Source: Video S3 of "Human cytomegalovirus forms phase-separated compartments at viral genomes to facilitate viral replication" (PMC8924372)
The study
The authors examine how HCMV builds the nuclear compartments where it copies its DNA. They use live imaging, photobleaching, light-induced clustering and purified protein to study the physical properties of the viral UL112-113 proteins, which are components of these compartments.

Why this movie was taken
It tests UL112-113 in the absence of infection. HEK293A cells (called 293T in one passage of the text) were co-transfected with plasmids for mNeonGreen-UL112-113 (green, nuclear) and mCherry-M45 (shown in magenta). M45 is another viral protein, known to form aggregates in the cytoplasm, and serves as the comparison. Cells were filmed live with 2% (w/v) 1,6-hexanediol, an alcohol that inhibits weak molecular interactions, in the medium (pulse) and after its removal (chase). The movie frames do not say when the drug was added or removed. One cell is shown; the yellow outline is most likely the nuclear boundary, as in the paper's figures. The printed clock runs from 0 to 65 min. No scale bar is visible.

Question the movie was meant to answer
Does 1,6-hexanediol affect the distribution of UL112-113 in the nucleus, is any effect lasting, and does M45 respond in the same way or differently?

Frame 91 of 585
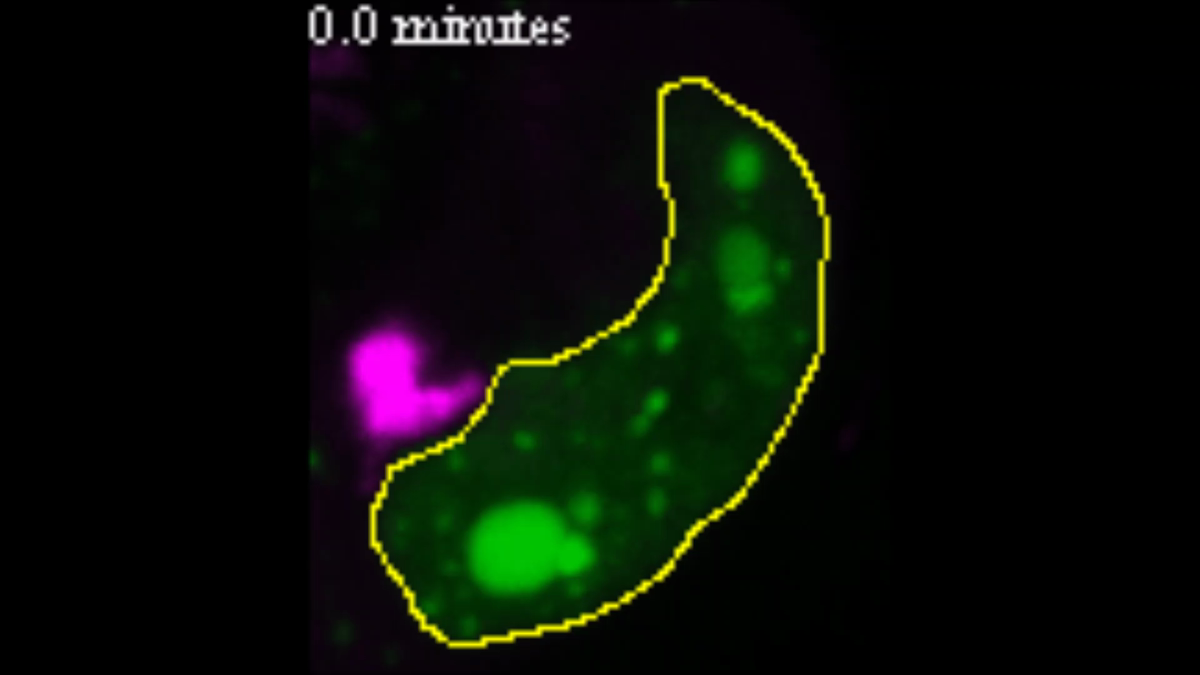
Without any other HCMV protein or replicating viral genome, UL112-113 has gathered into many separate bodies inside this transfected nucleus, so it can assemble there without infection. During infection, UL112-113 is known to help recruit the viral DNA polymerase machinery to early replication sites. Here the mNeonGreen tag reports only where the protein concentrates.

The nucleus holds one large, smooth, rounded body touching a smaller one, a few mid-sized bodies and many small foci, above a faint nucleoplasmic pool. Rounded outlines suggest surface tension, as in a liquid-like condensate whose molecules exchange with that pool, but a single frame cannot show exchange, and the touching pair may be fusing or merely adjacent.

M45 forms a dense, irregular, lobed mass in the cytoplasm, beside the indented side of the nucleus. In other work this mouse cytomegalovirus protein aggregates through a short self-interaction motif; one of its fragments also forms amyloid in vitro, which had not been shown in cells [PMC8431809]. Its angular shape here fits a solid that does not relax into a sphere.

Hexanediol will probe this difference: weak, mainly hydrophobic contacts should loosen, releasing UL112-113 into the nucleoplasm, whereas a stable aggregate should resist. The opening card labels this sequence the 2% hexanediol pulse, so the drug is probably just being added. Both assemblies are still prominent at 0 min, which makes this the baseline for the pulse.

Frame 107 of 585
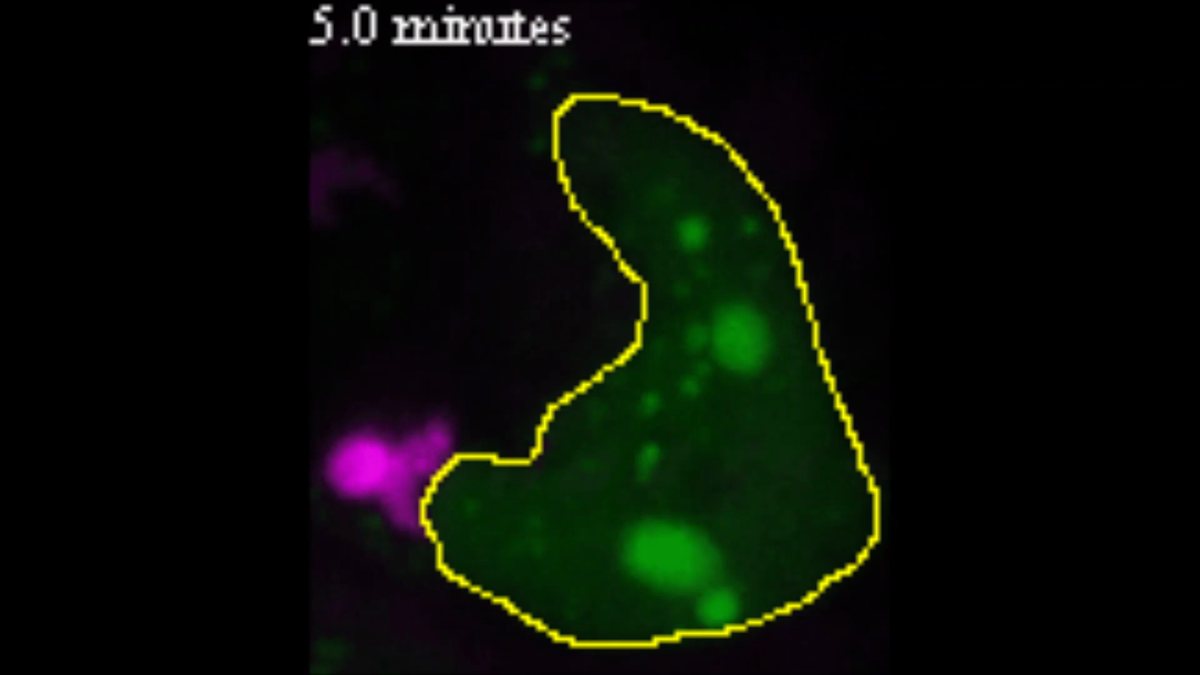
UL112-113 shows less material in its largest body, but loss to hexanediol cannot yet be separated from movement in depth. The largest body is smaller and dimmer, and many of the fine foci near it are gone or barely visible. The large body toward the other end of the nucleus, however, becomes slightly larger and rounder. A drug loosening contacts throughout the nucleus should weaken both, so tilting probably explains part of the change. The nucleoplasmic pool has not brightened, although protein spread through a whole nucleus might add little.

The lower large body and its small neighbour remain distinct, joined at most by a narrow neck, so they did not fuse over these 5 minutes.

The nucleus has also broadened and its bodies have moved, so the cell has changed shape or rotated. M45 urges the same caution: its aggregate is still compact and irregular beside the nucleus, but its profile is about a quarter smaller, and it too is dimmer and rearranged. The dimming alone therefore cannot be credited to selective dissolution of UL112-113; continued loss of its bodies while M45 persists would be stronger evidence.

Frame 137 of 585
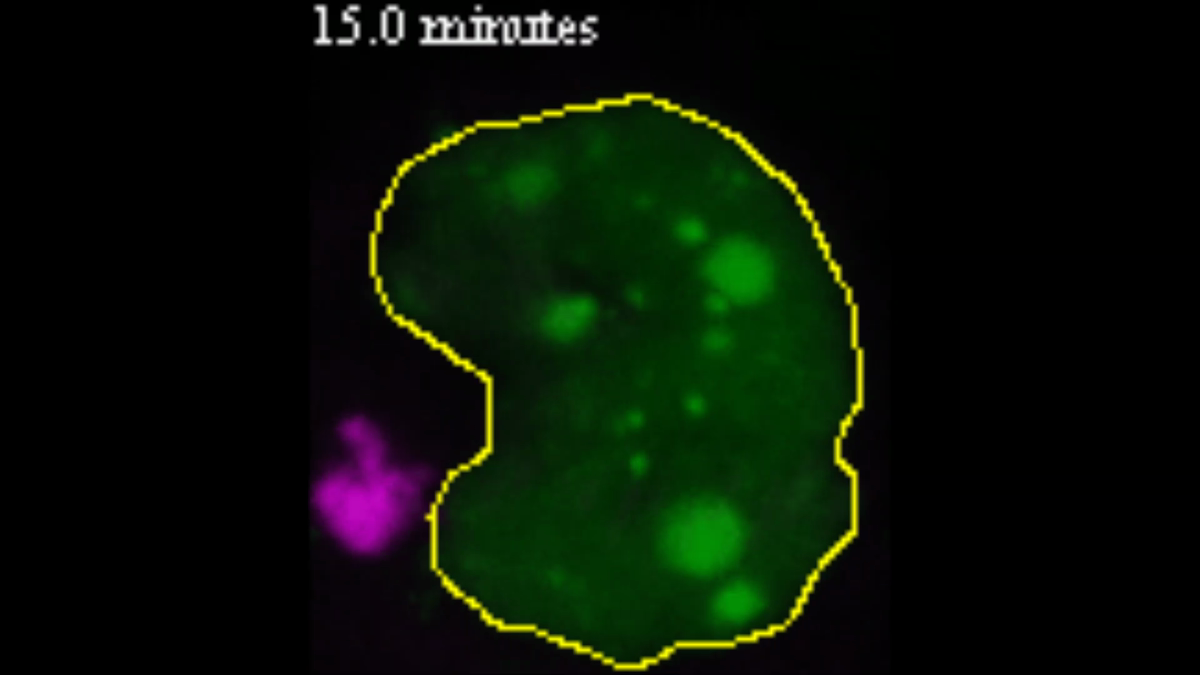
UL112-113 is holding its main condensates together through this interval, with no progressive dissolution. Both large bodies persist, and the lower one changes from oval to nearly round. Such rounding fits a liquid-like body relaxing under surface tension, though rotation could also change its profile. Its small neighbour now sits clear of it, so the contact did not lead to fusion.

The nuclear profile broadens markedly, by about 40 per cent in area, and two further bodies appear in the lobe beside the indentation. They probably came into focus as the nucleus flattened or turned, although new assembly cannot be excluded. The nucleoplasm looks slightly brighter, which could reflect modest release from condensates but is weak evidence alone.

M45 also persists, shifting from a compact mass with side lobes to a more ragged one, perhaps because the aggregate turned. The two proteins therefore show no clear difference in stability yet. After 15 min in the pulse UL112-113 is still strongly condensed, so any early action of the drug is limited or has not yet reached these bodies.

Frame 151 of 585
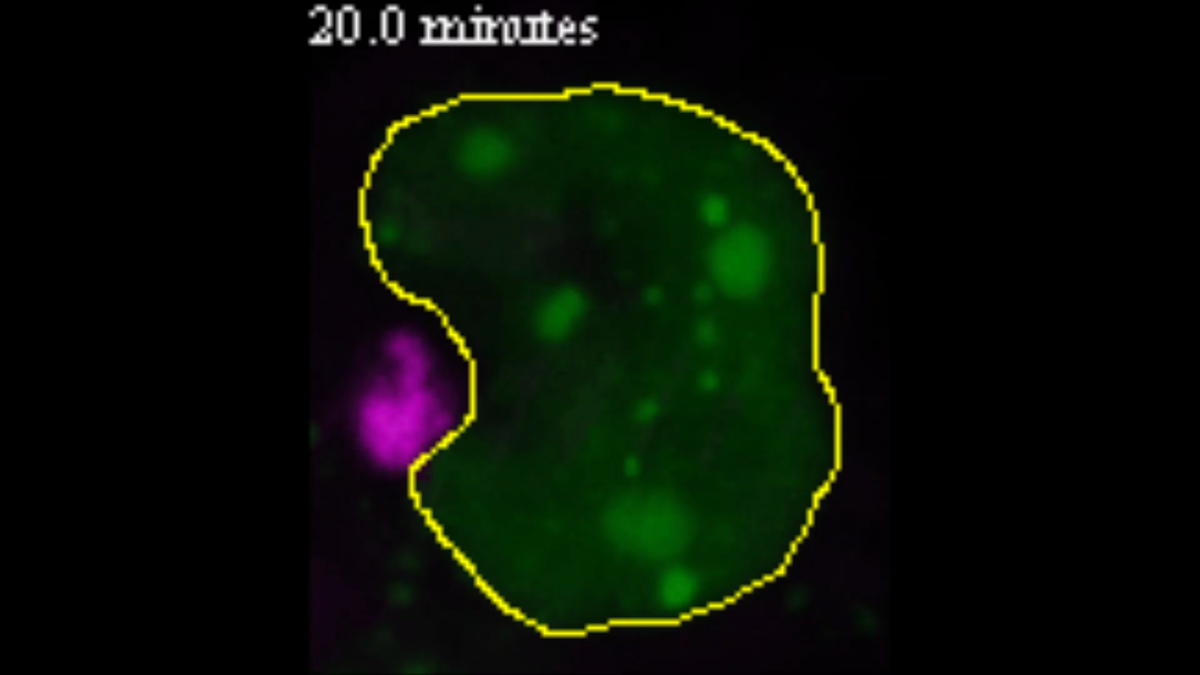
UL112-113 keeps its condensates through this interval, so after 20 min of the pulse hexanediol has still not dispersed them. Most bodies can be matched one to one, including the string of small foci, which would be expected to vanish early if the protein's solubility had risen sharply. The nucleoplasmic pool does not gain; UL112-113 signal across the nucleus is instead somewhat weaker, so part of the bodies' dimming is shared with the pool, while M45 is not dimmer.

The large lower body is the exception, becoming dimmer, broader and soft-edged by more than this shared drop, while its small neighbour stays bright. A drug spreading through the nucleus should weaken all the bodies, so this one probably moved out of focus, although early local loosening is possible. Its return to an oval profile weakens my earlier reading of its rounding as surface-tension relaxation.

M45 keeps its base and upward lobe as it comes to lie within the nuclear indentation, moving as a coherent mass, as a solid aggregate would. Faint UL112-113 spots outside the nucleus, some present since 0 min, now lie in a weak haze near the lower lobe; they probably belong to a neighbouring transfected nucleus rather than to exported protein.

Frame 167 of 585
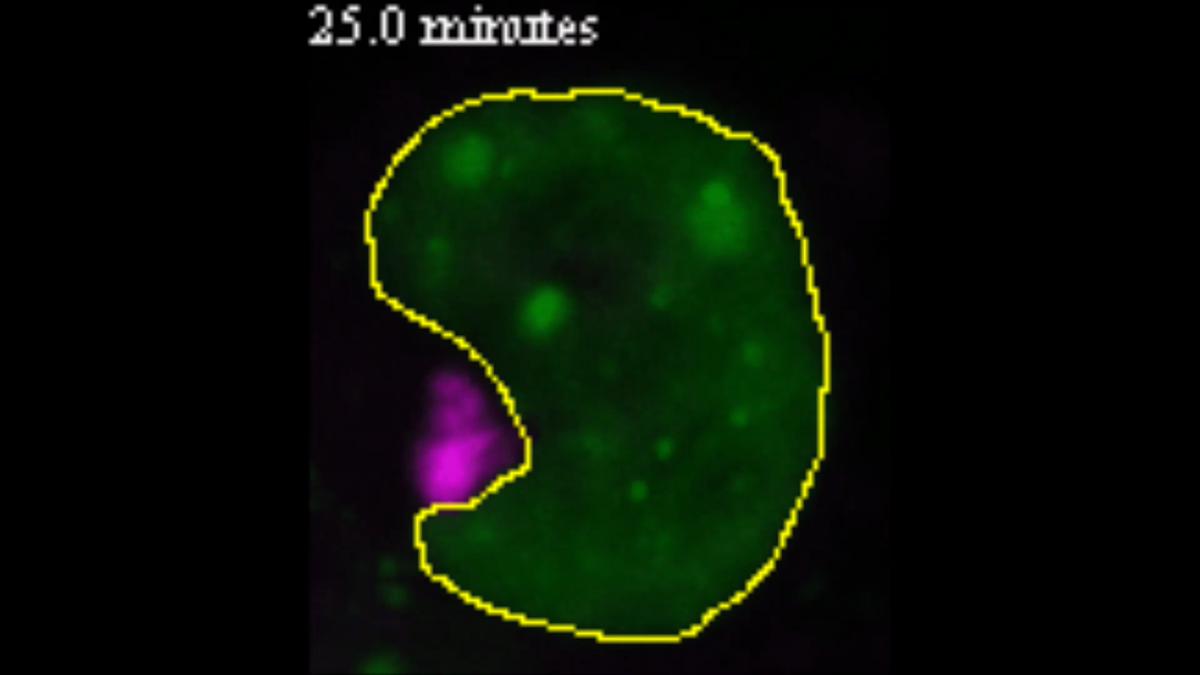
UL112-113 has lost about half of the condensed material visible in this plane, and partial dissolution is now a serious possibility. The large lower body and its bright small neighbour are both gone, and the large body on the far side from M45 is dimmer and soft-edged. The nucleoplasm is brighter than at 20 min but only back to its 15 min level, so it does not yet show released protein.

The loss is uneven, however. The body nearest the indentation stays bright and compact, and several fine foci persist, although a general rise in solubility should threaten small foci early. The nucleus has also curled further around M45, so tilting could have carried the lower pair out of focus together. The remaining small neighbour now overlaps its dim large partner but keeps its own bright outline, suggesting different depths rather than fusion.

M45 keeps its dense base and upper lobe, with a core at least as bright as before. This is the first hint that the two assemblies differ in stability, but continued loss of UL112-113 bodies is needed to confirm it.

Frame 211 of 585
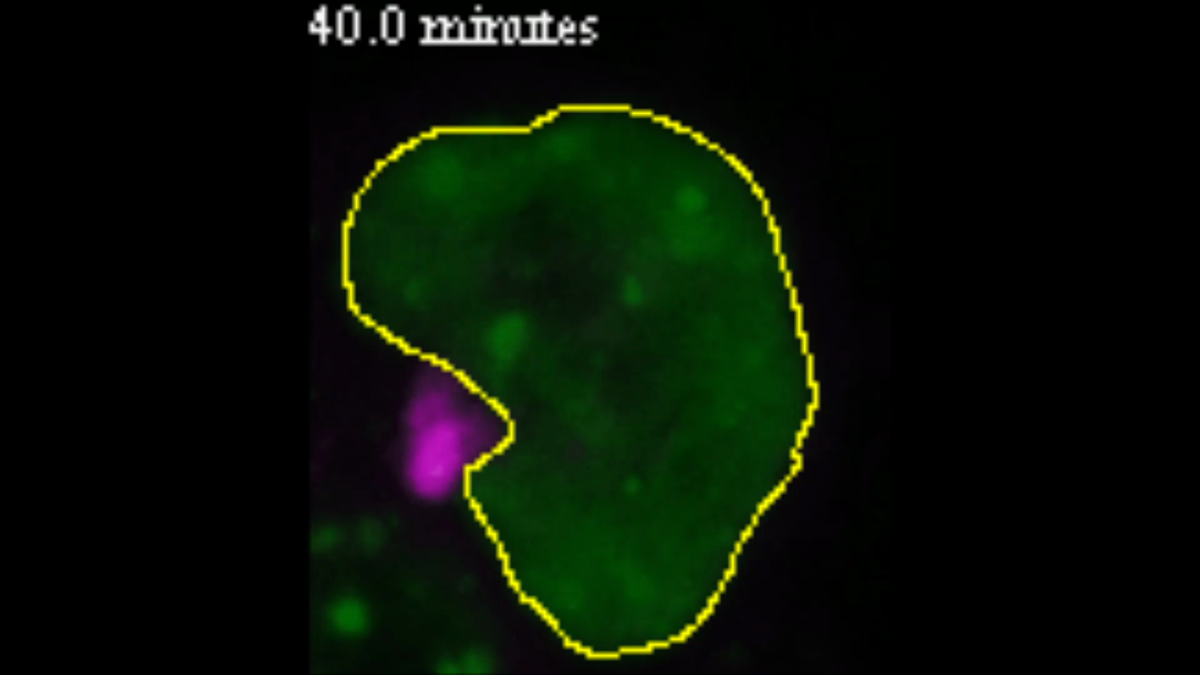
UL112-113 is now losing contrast between its condensates and the nucleoplasm, the pattern expected if weak contacts are loosening and protein is dispersing. The loss is gradual to 35 min, with the large far body giving up about a quarter of its excess signal while the body nearest the indentation changes less, and then quickens. By 40 min the body nearest the indentation is dimmer and less round, the large far body is a faint smudge beside its weakened small neighbour, and few fine foci remain. The pool in the lower lobe is about a tenth brighter, which fits release better than bleaching would.

A focus shift remains possible, because the nucleus also reshapes in this step, its lower lobe narrowing and the indentation opening. The neighbouring cell's nucleus comes further into view, with condensates set in a faint haze. One stays bright at 40 min, arguing against uniform dissolution, though expression or focal depth may differ.

M45 dims slightly and its profile narrows, but it keeps its dense core and upper lobe, strengthening the hint that it is the more stable assembly.

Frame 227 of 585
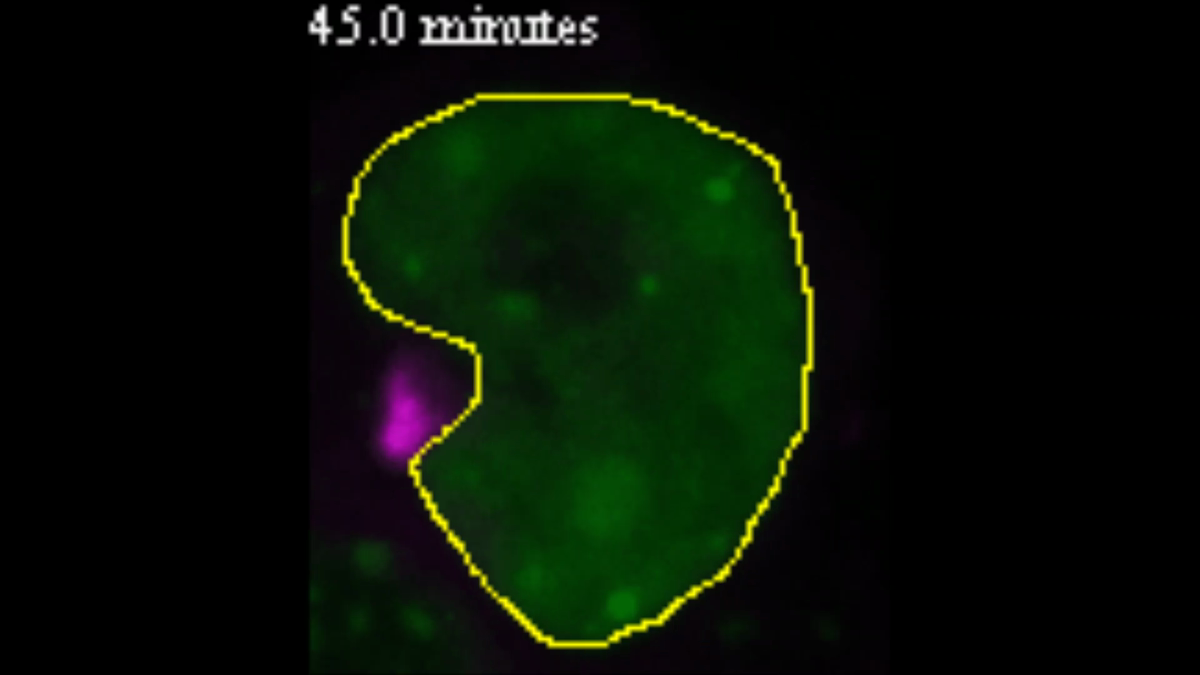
UL112-113 remains only weakly condensed: its large bodies keep fading into the nucleoplasm while several small foci stay compact. The large far body is almost indistinguishable from the pool, though its small neighbour is still sharp, and the body nearest the indentation has shrunk to a faint patch. The bright body in the neighbouring cell is also no longer evident, leaving only dimmer foci there, which fits a shared effect of the drug but could equally reflect a common focus shift.

In the lower lobe, a broad, diffuse patch appears with a compact body near the nuclear edge. They resemble the earlier large-and-small pair, so the pair's disappearance was probably at least partly a focus effect rather than complete dissolution. The large partner is now much fainter and softer than before it vanished, so it has probably also lost protein in the meantime. Recondensation is not expected while the pulse lasts.

M45 presents a smaller, narrower profile but keeps its dense core. Its persistence still suggests greater stability, although its changing profile again warns of movement in depth.

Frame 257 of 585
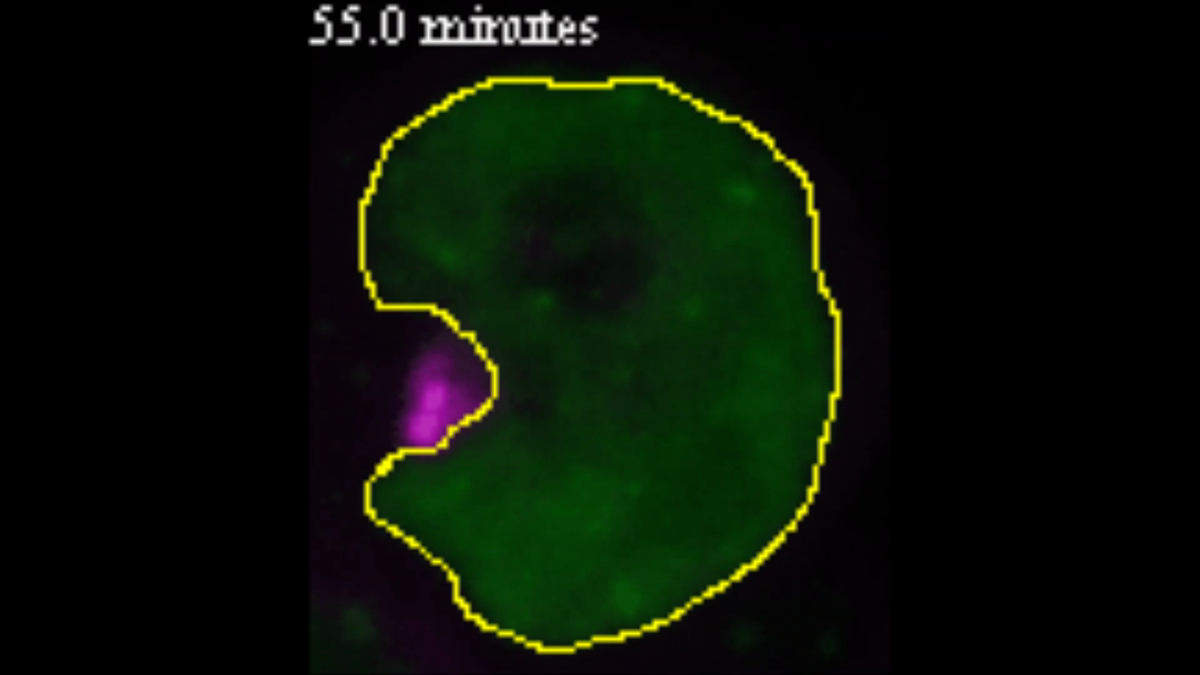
UL112-113 now appears to be dispersing through the nucleoplasm, as expected if hexanediol is weakening the contacts that hold its condensates together. The compact foci that outlasted the large bodies now fade too: most are weaker or gone by 50 min, and by 55 min only faint remnants remain in a nearly even pool, with well under one per cent of the nuclear signal still standing out as bodies. The broad patch in the lower lobe also flattens into its surroundings, as a dissolving remnant would. Bleaching should dim the pool as well, yet it stays similarly bright.

The pool still avoids a dark zone, probably a nucleolus, so the released protein is not spreading everywhere. The nucleus broadens and wraps further around M45, so some depth change remains possible. However, M45 keeps a bright, structured core, which makes a general loss of focus less likely. This is the clearest contrast so far: UL112-113 assemblies dissolve, though incompletely, while the M45 aggregate resists. Whether the loss is reversible is untested here.

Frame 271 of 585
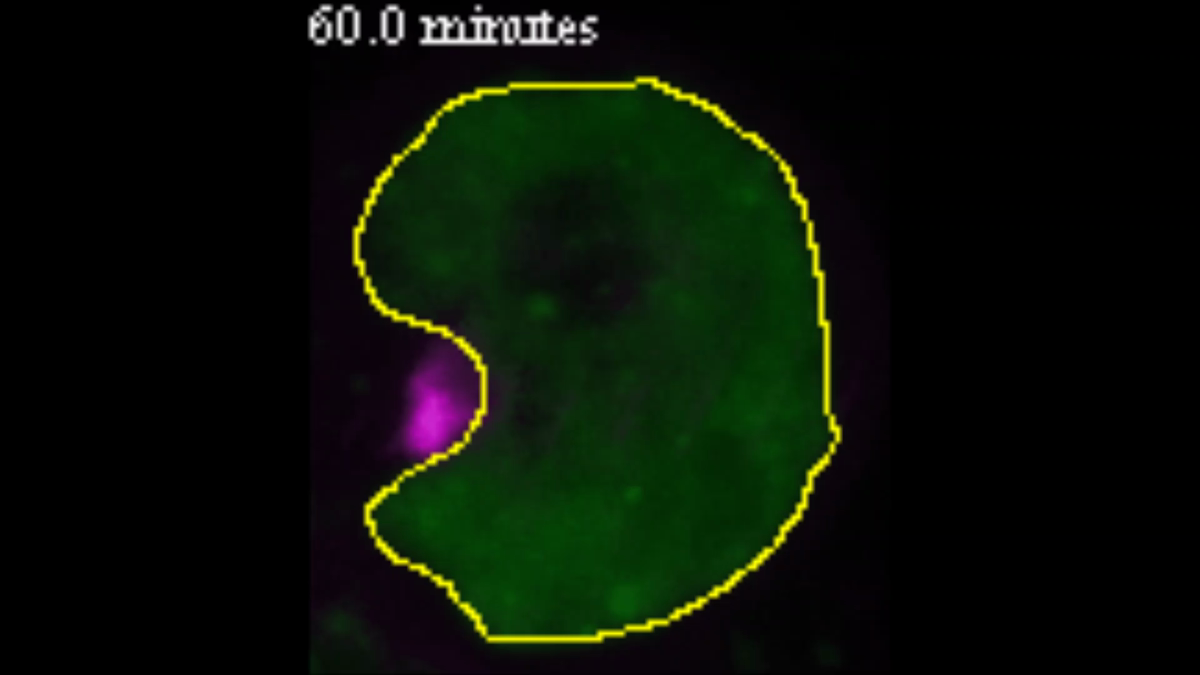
UL112-113 remains mostly dispersed through the nucleoplasm, with no return of its large bodies. M45 is at least as bright and compact as at 55 min, so a general loss of focus is a less likely reason for their absence, although the two proteins could still lie at different depths. The even pool that persists around the dark, probably nucleolar zone fits protein that is now dissolved rather than destroyed or bleached.

A few small foci stand out slightly more: one beside that dark zone, one in the lower lobe and one near the nuclear edge. They lie close to faint remnants seen at 55 min, while the remnant on the far side has weakened. They are probably residual condensates that resist the drug or have come into better focus; total condensed signal is essentially unchanged, which suggests that dissolution has run its course at this dose. Such remnants could later act as seeds, but nothing here shows regrowth.

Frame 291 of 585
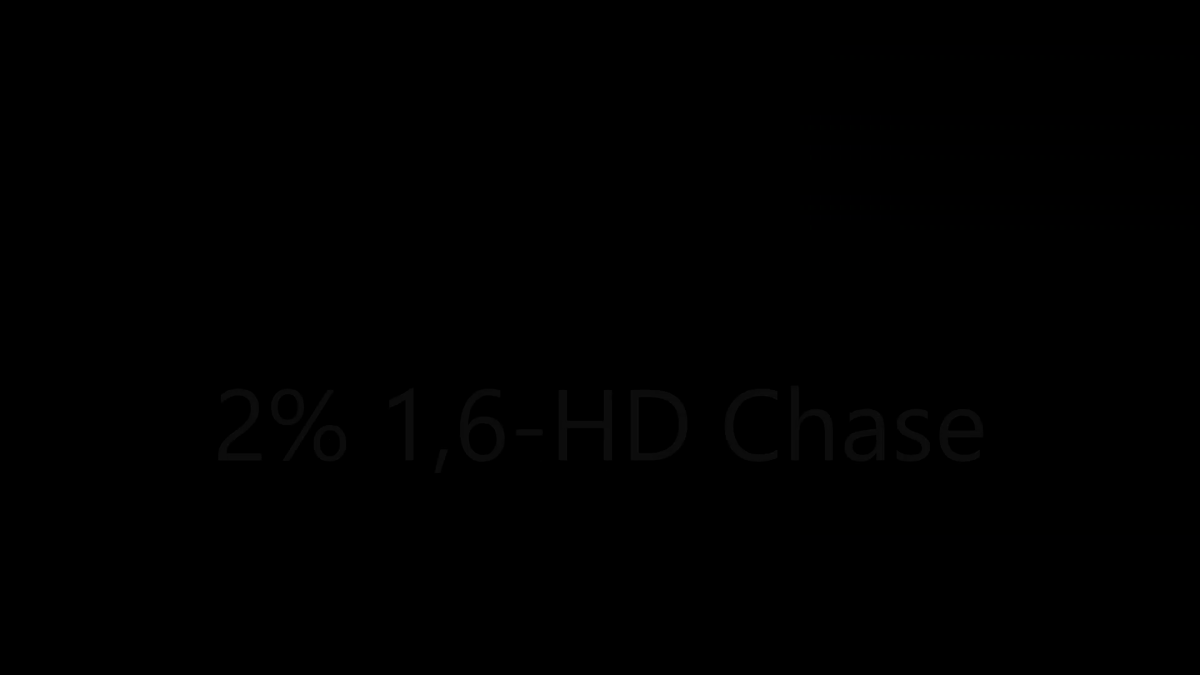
The experiment now moves to the chase, in which hexanediol is removed; the title card shows no cell, and neither UL112-113 nor M45 changes visibly before it. The preceding hour was the labelled pulse, making UL112-113's loss of large condensates by 60 min a response in the drug's presence.

The loss was spread over most of that hour. Condensed signal in the imaged plane fell by about two thirds between 15 and 25 min, partly because bodies left focus, dropped again by 40 min and was nearly gone by 50 to 55 min. Hexanediol can reduce other nuclear condensates within 2 to 5 minutes [PMC8369800], so this slower course could reflect fairly strong contacts, slow drug delivery or secondary effects of long exposure.

If weak contacts were reversibly blocked, UL112-113 should regather from the nucleoplasm, perhaps at the surviving foci, as the pool dims. Failure to do so could mean lasting cell damage rather than irreversible disassembly.

